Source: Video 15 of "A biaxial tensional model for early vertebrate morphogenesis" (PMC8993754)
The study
The authors propose a physical model in which tissue tension along ring-like and radial lines shapes the early vertebrate body. They compare simple 2D viscous simulations of a body seen from the side with time-lapse films of chicken embryos.

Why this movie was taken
It gives a living side view of the anterior body, to set beside simulations in which forces are applied along the ventral edge. It is time-lapse video-microscopy of a chicken embryo in profile, in a single greyscale panel. No treatment, genotype, stain or fluorescent marker is stated. Magnification is 2X at first, then 4X, so a jump in apparent size partway is a change of magnification, not growth. The frames shown have no labels, clock or scale bar; the frame interval, total duration and exact embryo age are not stated for this movie. A figure of stills from it names the central nervous system, somites, yolk sac, dorso-ventral boundary and cardiac crescent, but these are not marked here.

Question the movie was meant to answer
Seen from the side, how do the shape and orientation of the anterior body and the tissue beneath it change over time, if at all?

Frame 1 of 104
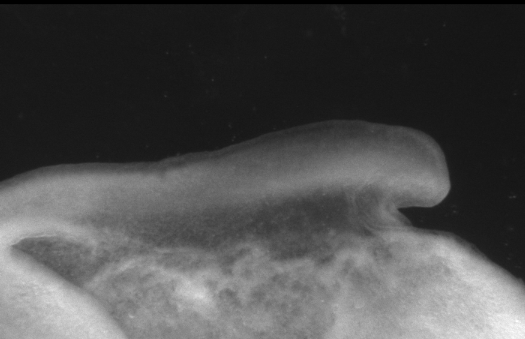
The chick embryo here has already lifted its head off the yolk sac: the rounded anterior end of the neural tube and its covering ectoderm project freely, with a cleft, the subcephalic pocket, beneath. This is the product of the head fold, in which a flat sheet of ectoderm, mesoderm and endoderm bends under itself to make the head and, inside, the foregut. Contrast appears to come from light scattered by the tissue, so denser or thicker layers stand out.

The trunk behind continues as a long, nearly straight axis merging with extraembryonic tissue, whose mottled texture probably reflects yolky endoderm and early blood islands. Just behind the cleft, curved strands sweep from the underside of the head down into the yolk sac. This junction is where the dorso-ventral boundary turns and where the cardiac crescent would be expected, though no beating can be judged from one frame.

In the authors' model, tension along this ventral edge should pull on and bend the anterior body. At the start the head is blunt and points forward, its tip only slightly turned down, with no strong cranial flexure. The movie can show whether the head bends and the junction moves, but it does not measure force.

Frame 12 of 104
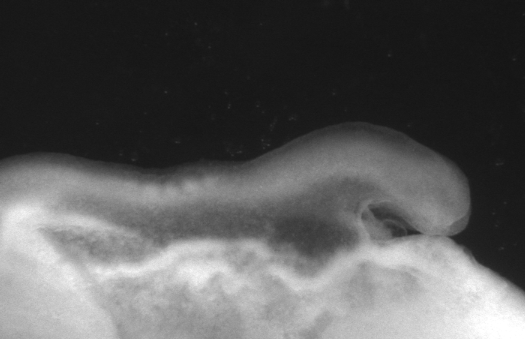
The head is flexing ventrally: its dorsal side arches, and its tip swings down by nearly 20 degrees until, in profile, it meets the yolk sac, nearly closing the view into the subcephalic pocket. The descent quickens late in the interval and stops at contact. Behind the arch, the back sinks into a shallow saddle, so the axis bends along its length rather than the head simply drooping.

Meanwhile the trunk slides forward by about a quarter of the head's depth, carrying the head out over a throat that hardly moves forward. Tissue advancing against an anchored ventral side would be expected to bend this way. At the rear of the pocket, the loose strands gather into a compact, concave band that stays attached to the yolk sac, and a bright ridge sharpens along the border between body and yolk sac. Both fit tissue being drawn together along the dorso-ventral boundary, as the model proposes. Faster growth of the dorsal neural tube could bend the head similarly, and shape alone cannot separate the two.

In the trunk, a row of paired-looking blocks becomes distinct beside the neural tube, probably somites that are condensing or becoming easier to see.

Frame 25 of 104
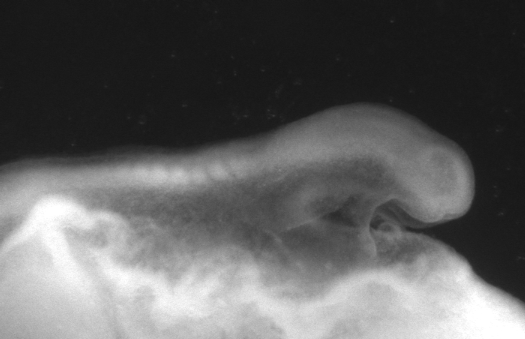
The embryo is rising off the yolk sac while its ventral flexure deepens slightly: the trunk tips head-up by about 6 degrees, yet the front of the head turns a few degrees further down. The arch and head lift together, so the tip, which still touched the yolk sac early on, clears it by mid-interval and the subcephalic pocket reopens. The saddle in the back also flattens as the trunk rises and keeps sliding forward, again by about a quarter of the head's depth. The throat does not advance with it, so the region between them shortens and arches upward. Axis growth or a pull along the ventral edge could drive that advance.

Beneath the head, the strand at the rear of the pocket stays attached as the tissue behind it opens into a dark space crossed by a pale, curved band. This is probably the pericardial cavity with the forming heart or foregut floor, but no beating can be judged. The bright ridge below recedes and breaks up, which weakens my earlier reading of it as a tightening dorso-ventral boundary.

A rounded patch emerges on the side of the front of the head, probably the optic vesicle. More somites become distinct toward the head; because somites form head to tail, this more likely reflects maturation or clearer viewing than new segmentation.

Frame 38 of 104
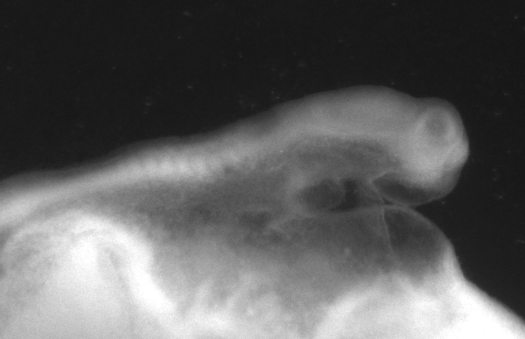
The front of the head is lifting relative to the arch behind it, so the ventral bend is easing. The whole axis tilts head-up, but the eye region rises more than the top of the arch, and from mid-interval a shallow notch separates the two dorsally. The notch probably marks a boundary between brain vesicles. The head could also be rolling about its long axis, as chick heads do at later stages, which would shift the eye toward the dorsal outline.

The optic patch sharpens into a smaller, dark-centred ring, suggesting an optic vesicle beginning to form a cup. A clear, membrane-bounded layer widens beneath the brain, either loosened surface ectoderm or early amniotic fold.

In the presumed pericardial cavity a rounded lobe becomes distinct, supporting a developing, perhaps looping, heart. The strand at the rear of the pocket thins while the tissue ahead of it clears and domes up, probably from fluid filling. This fits stretching, but thinning alone does not measure tension.

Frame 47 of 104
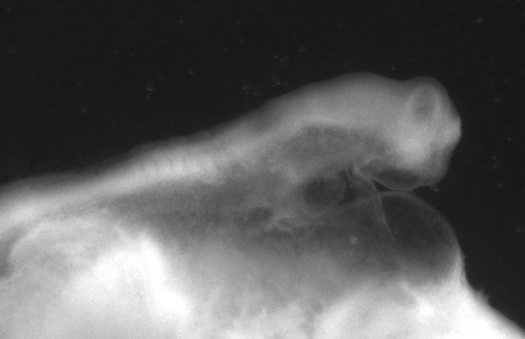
The head keeps lifting, but now mainly because the axis steepens behind it: the hindbrain-neck region rises more sharply from the somite-bearing trunk, while the head tip draws slightly back toward the body. The dorsal notch deepens gradually, so the brain vesicles are becoming better defined, or the head is rolling further. The eye ring narrows into an upright oval with a clearer rim, which fits either optic cup formation or a changed viewing angle.

The clear layer beneath the brain flattens and travels with the head, favouring loosened surface ectoderm over the amniotic fold I suggested earlier. The dome below swells upward and forward, probably a thin extraembryonic membrane inflated by fluid. Where it meets the throat, several strands become distinct and converge, as membranes gathered or pulled between head and yolk sac would. The rounded, presumed heart lobe sharpens but barely moves, so the head is lifting relative to a ventral region that stays anchored. Tension could produce this, but so could fluid pressure beneath.

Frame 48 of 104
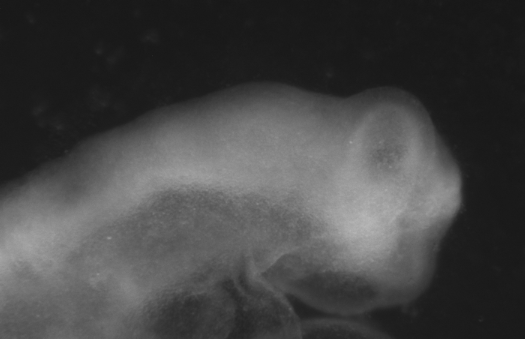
The embryo shows no clear movement or growth here. The objective has changed to 4X, and the head's proportions and tilt are essentially preserved: the dorsal notch, eye, blunt front and converging throat strands keep the same arrangement at about twice the size. The head's underside also still lies almost against the fluid-filled dome, so the lifting is neither advanced nor reversed.

The closer view shows the eye's rim as a clear arch dorsally and at the sides that fades ventrally into dense head tissue. That would fit an optic cup still open on its stalk or fissure side, though thick tissue behind could hide a closed rim. A thin, continuous layer bounds the clear space under the brain, further supporting loosened surface ectoderm.

The somites and most of the yolk sac are now out of view, so later head movement must be judged against the throat strands and presumed heart lobe, which could themselves move.

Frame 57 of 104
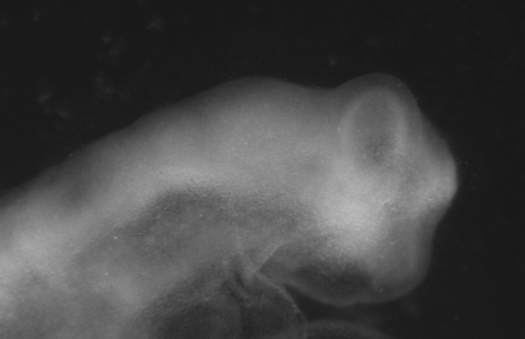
The head resumes its slow lift and tips back by about 2 degrees as it rises: the eye bulge and blunt front climb more than the arch behind them, and the whole front draws back toward the body about as much as it rises. The eye bulge now stands above the arch, so the anterior brain is still easing slightly out of its ventral bend, or rolling further. The movement is gradual, without a sudden step. The trunk moves the opposite way, sliding forward and sinking a little, so the neck and arch between them shorten by about 6 percent. The head is therefore not simply pivoting; the anterior axis is being compacted and bowed upward.

Beneath, the throat strands and fluid-filled dome stay low or sink slightly, and the gap between dome and head widens. That argues against my earlier idea of fluid pressure if it meant the dome pushing directly on the head, though pressure inside the body could still contribute. The fold from the throat to the head's underside steepens as the two separate, consistent with a tethered membrane being stretched; its load is unknown.

The eye's oval rim sharpens, especially along its sides, but no lens is discernible, so its stage and identity remain inferred.

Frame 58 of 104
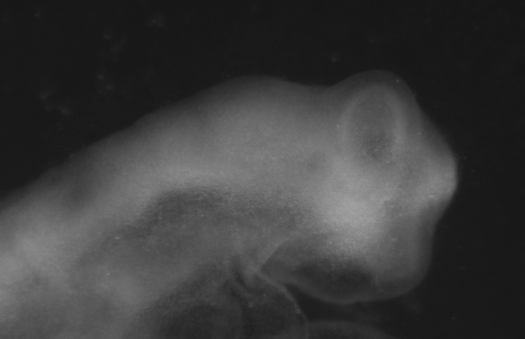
The head continues to rise, by a small step about twice the size of the one before. The blunt front lifts most, the eye bulge nearly as much while also shifting back, the head's underside somewhat less, and the arch least, so the front tips slightly up relative to the arch. The trunk also moves, sliding forward and sinking a little, so this is again the two ends of the anterior body changing place together and not the front of the head acting alone. The throat barely moves. This fits the anterior brain continuing to unbend or roll above an anchored throat, although a step this small cannot separate the two or reveal the force behind it.

The whole field dims at once by about one-seventh, with texture and boundaries unchanged, so this is a change of illumination and not tissue thinning or clearing. The larger step coincides with it, so extra time may have passed between these two frames and the movement need not mean a real acceleration. The eye's oval rim keeps its shape, with no sign of new cup or lens formation.

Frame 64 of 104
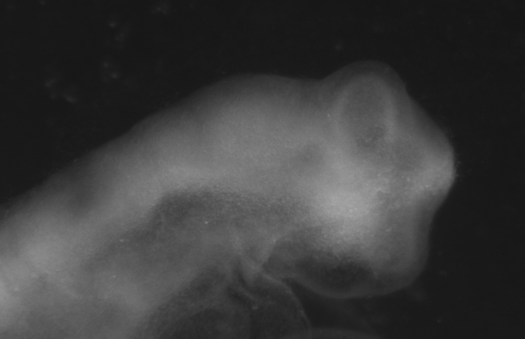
The head keeps rising and easing slightly out of its ventral flexure, turning about 2 degrees head-up without a sudden step. The eye bulge and the blunt front climb by similar amounts, but the bulge and the dorsal notch also shift back toward the trunk about twice as far as the front does. The distance from the eye to the front therefore lengthens, so the head is not simply swinging as a rigid piece. Growth or inflation of the anterior brain vesicles could reshape it this way, and a roll about the long axis could change the eye's outline too.

The head's underside lifts as the throat strands and dome shift slightly ventrally and forward, so the gap between them widens and the throat fold steepens further. That again fits a membrane spanning two diverging parts, although its load is unknown. The trunk slides forward and its dorsal edge sinks at the rear, so a small head-up tilt of the whole axis adds about half of the turn, and the arch between trunk and head shortens again.

The eye rim stays oval, with no discernible lens.

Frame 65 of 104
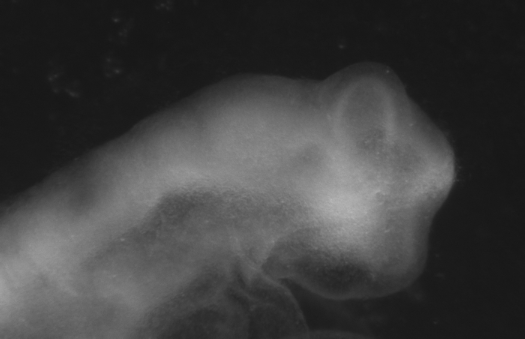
The embryo almost holds its posture, with a slight reversal at both ends: the eye bulge, blunt front and underside dip, and the trunk's dorsal surface rises a little, undoing roughly the last frame or two of lifting. The dorsal notch, eye, front and underside keep the same relation to one another. Because the whole field brightens and sharpens in the same step, a brief relaxation around an interruption of the recording would explain this as well as any active change, and it does not show that the head's lift has reversed.

The eye's oval rim looks crisper, but surface texture elsewhere sharpens too, so a change of focus explains this better than optic cup maturation. Tissue below the throat shifts slightly; a membrane over fluid or a beating heart could do so, but two frames cannot show a beat. The gap between head and dome persists, so their earlier separation has been maintained.

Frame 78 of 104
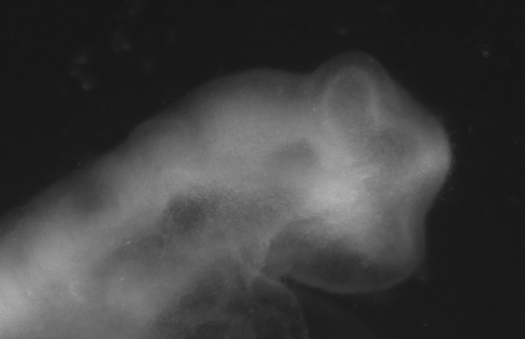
The head resumes its slow lift, so the pause I noted was temporary. The blunt front climbs most and the eye bulge both rises and shifts back toward the trunk, turning the head about 4 degrees head-up. The trunk tilts the same way by 1.5 to 2 degrees as its rear dorsal edge sinks, so up to half of the turn is the whole axis tilting and the rest is the anterior brain easing out of its bend, or rolling.

The trunk also slides forward while the head moves back, and the arch between them shortens by almost a tenth. The dorsal notch accordingly moves closer to the crest of the arch. This fits the axis being compacted and bowed upward between a moving trunk and a throat that does not advance, although a roll of the head could foreshorten part of it. The eye's rim narrows, as a vesicle turning edge-on would, and a dark area between it and the front becomes more distinct, perhaps a brain cavity coming into view. A second dark patch also becomes distinct inside the head behind the eye.

The throat junction sinks slightly while the head lifts, and its fold steepens, again consistent with a tethered membrane being stretched. Beneath the neck, a compact dark patch emerges, possibly a pharyngeal cavity or pouch. The strands below the throat fade, but softer focus explains that, so I would not infer slackening or rupture.

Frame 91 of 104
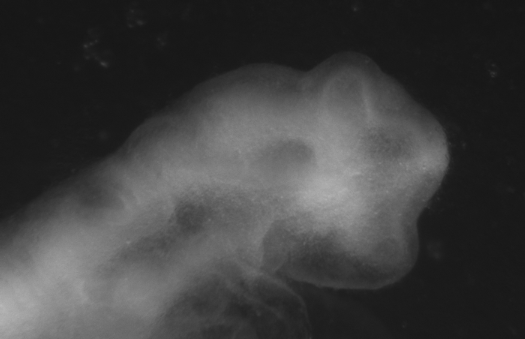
The head has stopped tipping up and now turns gently the other way: its front rotates about 2 degrees ventrally while the trunk still tips slightly head-up, so the ventral bend is deepening again. The largest movement is in the lower lobe beneath the blunt front, which draws back toward the throat and rounds up, deepening the ventral indentation. The dorsal bulge no longer climbs and only edges back, while the arch behind it rises gradually. The trunk keeps sliding forward, so the arch shortens by about 6 percent more. Forebrain flexure over an anchored throat would look like this; expanding brain vesicles or continued rolling could contribute.

A second swelling becomes clearer along the dorsal neck, perhaps a hindbrain segment or the ear rudiment. The rounded dark patch inside the head sharpens and broadens, probably a cavity, although improved focus contributes.

The oval in the dorsal bulge narrows a little more and has one nearly straight edge, still with no lens. It is continuous with the round patch that first appeared on the side of the front of the head, so an optic vesicle turning edge-on is the likelier reading; a midbrain wall, with the notch as the midbrain–hindbrain boundary, cannot be excluded without a marker. The throat strands are clearer again, supporting focus loss rather than rupture earlier; their attachment holds.

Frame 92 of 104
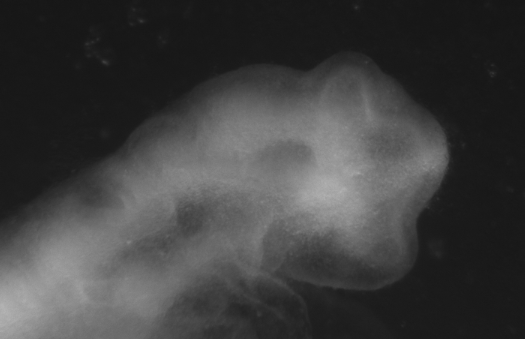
The embryo holds its posture over this single step. The arch, dorsal notch, dorsal bulge with its oval, blunt front and rounded ventral lobe keep essentially the same outline, and the throat strands stay attached. What little movement there is continues the earlier trend, with the head edging back and the trunk edging forward, so the slow shortening between them has probably not stopped; one interval this still cannot show its rate.

Tissue grain and internal edges keep nearly the same sharpness, so there is no sign of new cell rearrangement or wall formation. The rounded dark patch in the head keeps its size and place, so it is probably a real cavity or thinner region. The tissue below the throat, presumably around the heart, is also almost unchanged; no beat can be established.

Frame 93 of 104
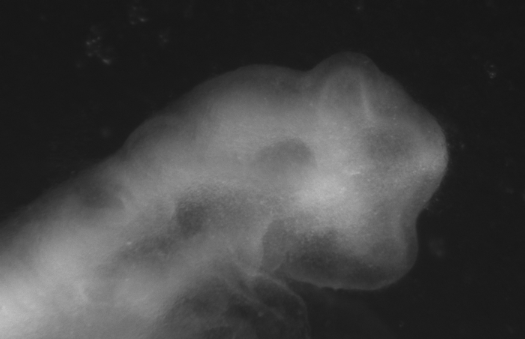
The embryo again holds its posture. The arch, dorsal notch, dorsal bulge and ventral lobe keep their outlines, and the neck and trunk stay in place. Small landmarks within the trunk barely move, which argues against a hidden stretch or tilt of the axis over this step.

The rounded patch in the head keeps its place and its curved lower boundary, which supports a discrete cavity or vesicle, although its identity is unclear. The whole field brightens slightly at once while sharpness hardly changes, so small gains in contrast, including along the paired edges within the dorsal bulge, reflect illumination and not growth.

The throat stays attached. Tissue around the presumed heart shifts by about as much as the rest of the embryo and keeps its detail, so this step gives no evidence of heart motion or of membranes slackening.

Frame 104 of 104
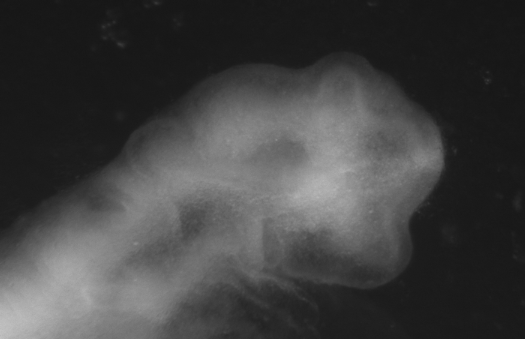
The head is no longer lifting but drawing gently back toward the neck and turning about 1 degree ventrally. The front, ventral lobe and dorsal bulge all retreat slightly at nearly constant height. The trunk moves the opposite way as a whole, sliding forward and sinking a little while it tips about 1.5 degrees head-up, so the neck between them shortens by about 5 percent and the ventral bend deepens slightly. Real axial compaction fits this best, because both ends move toward each other; some turning of the head out of the plane may add to it.

The dorsal neck swelling stands out more, with a sharper step behind it, as a hindbrain segment or ear rudiment coming into profile would. The oval in the dorsal bulge narrows further, which fits continued rolling. The throat is carried slightly forward and its rear edge straightens, while the smooth wall around the presumed heart below it breaks into several folds. Part of this may be focus, but a membrane crumpling as the body shortens would look similar.

Overall, the anterior body bends down, lifts with its axis and partly unbends, then bends slightly again over a persistently attached throat, and it ends more flexed than it began. That fits a ventral tether, but the movie cannot show that tension drives the motion.

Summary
The chick's anterior body is a thick, bending neural tube and its covering, free above the subcephalic pocket but tethered ventrally at the throat, where head, presumed heart region and yolk sac meet. At frame 1 the head is blunt and almost straight. By frame 12 it has turned down nearly 20 degrees and its tip meets the yolk sac; by frame 25 head and trunk have lifted clear, with the bend slightly deeper. Through frame 47 the whole axis tips head-up and the head partly unbends, somites become distinct, and a dome, probably a fluid-filled membrane, swells beneath the head. Throughout, the trunk slides forward, by about half a head depth between frames 12 and 47, while the throat advances little, so the neck shortens and arches. Frame 48 brings the change to 4X, not growth. From frames 48 to 78 the anterior head tips up and back by 8 to 10 degrees, of which up to about half is the axis tilting. From frame 78 this reverses gently: the front turns ventrally by about 3 degrees, the lower lobe draws toward the throat and the contour becomes lobed. By frame 104 head and trunk are still approaching and a dorsal neck swelling stands out. Growth, fluid pressure, tissue tension and head rolling could all contribute.

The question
The movie answers this partly. Shape and orientation clearly change: the blunt, forward-pointing head (frame 1) bends down to the yolk sac (frame 12), lifts (frames 25–47), tips back (frames 48–78), then bends slightly ventrally again and becomes more lobed (frames 78–104). Relative to the trunk it stays more flexed than at the start; much of the later lift is the axis steepening. Beneath it, the pocket nearly closes and reopens, a rounded presumed heart lobe appears, and a dome swells by frame 47 before the head separates from it. The persistent throat attachment and the advancing trunk fit flexure over a ventral tether, as the model expects. However, no force is measured, a single profile cannot fully separate unbending from rolling, steps in illumination suggest interruptions at frames 58, 65 and 93, and the magnification change prevents direct size comparison. The movie therefore does not establish ventral-edge tension as the cause.

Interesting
1. Trunk and head approach each other while the neck arches (all clear intervals from frame 25, with head and trunk moving in opposite directions). Axis growth against an anchored throat, or a ventral pull that drags the trunk forward, could explain this. I am confident of the approach, not its cause. Cutting the throat attachment and measuring recoil, with sham-cut controls, would test it.

2. The oval structure moves to the dorsal outline and narrows steadily (frames 28–104), as an optic vesicle would if the head rolled and turned it edge-on. Rolling onto one side is normal for chick heads at later stages. I am moderately confident of the roll, less of its size. 3D imaging with regional brain markers would separate roll from reshaping and test whether the oval is eye or midbrain.

3. The smooth wall around the presumed heart breaks into folds late (frames 93–104) as the body shortens. It may crumple under compression or lose fluid, and focus contributes. I am fairly sure of the change in outline only. Dye injection, repeated z-stacks and faster imaging could test fluid loss, folding and heart motion.

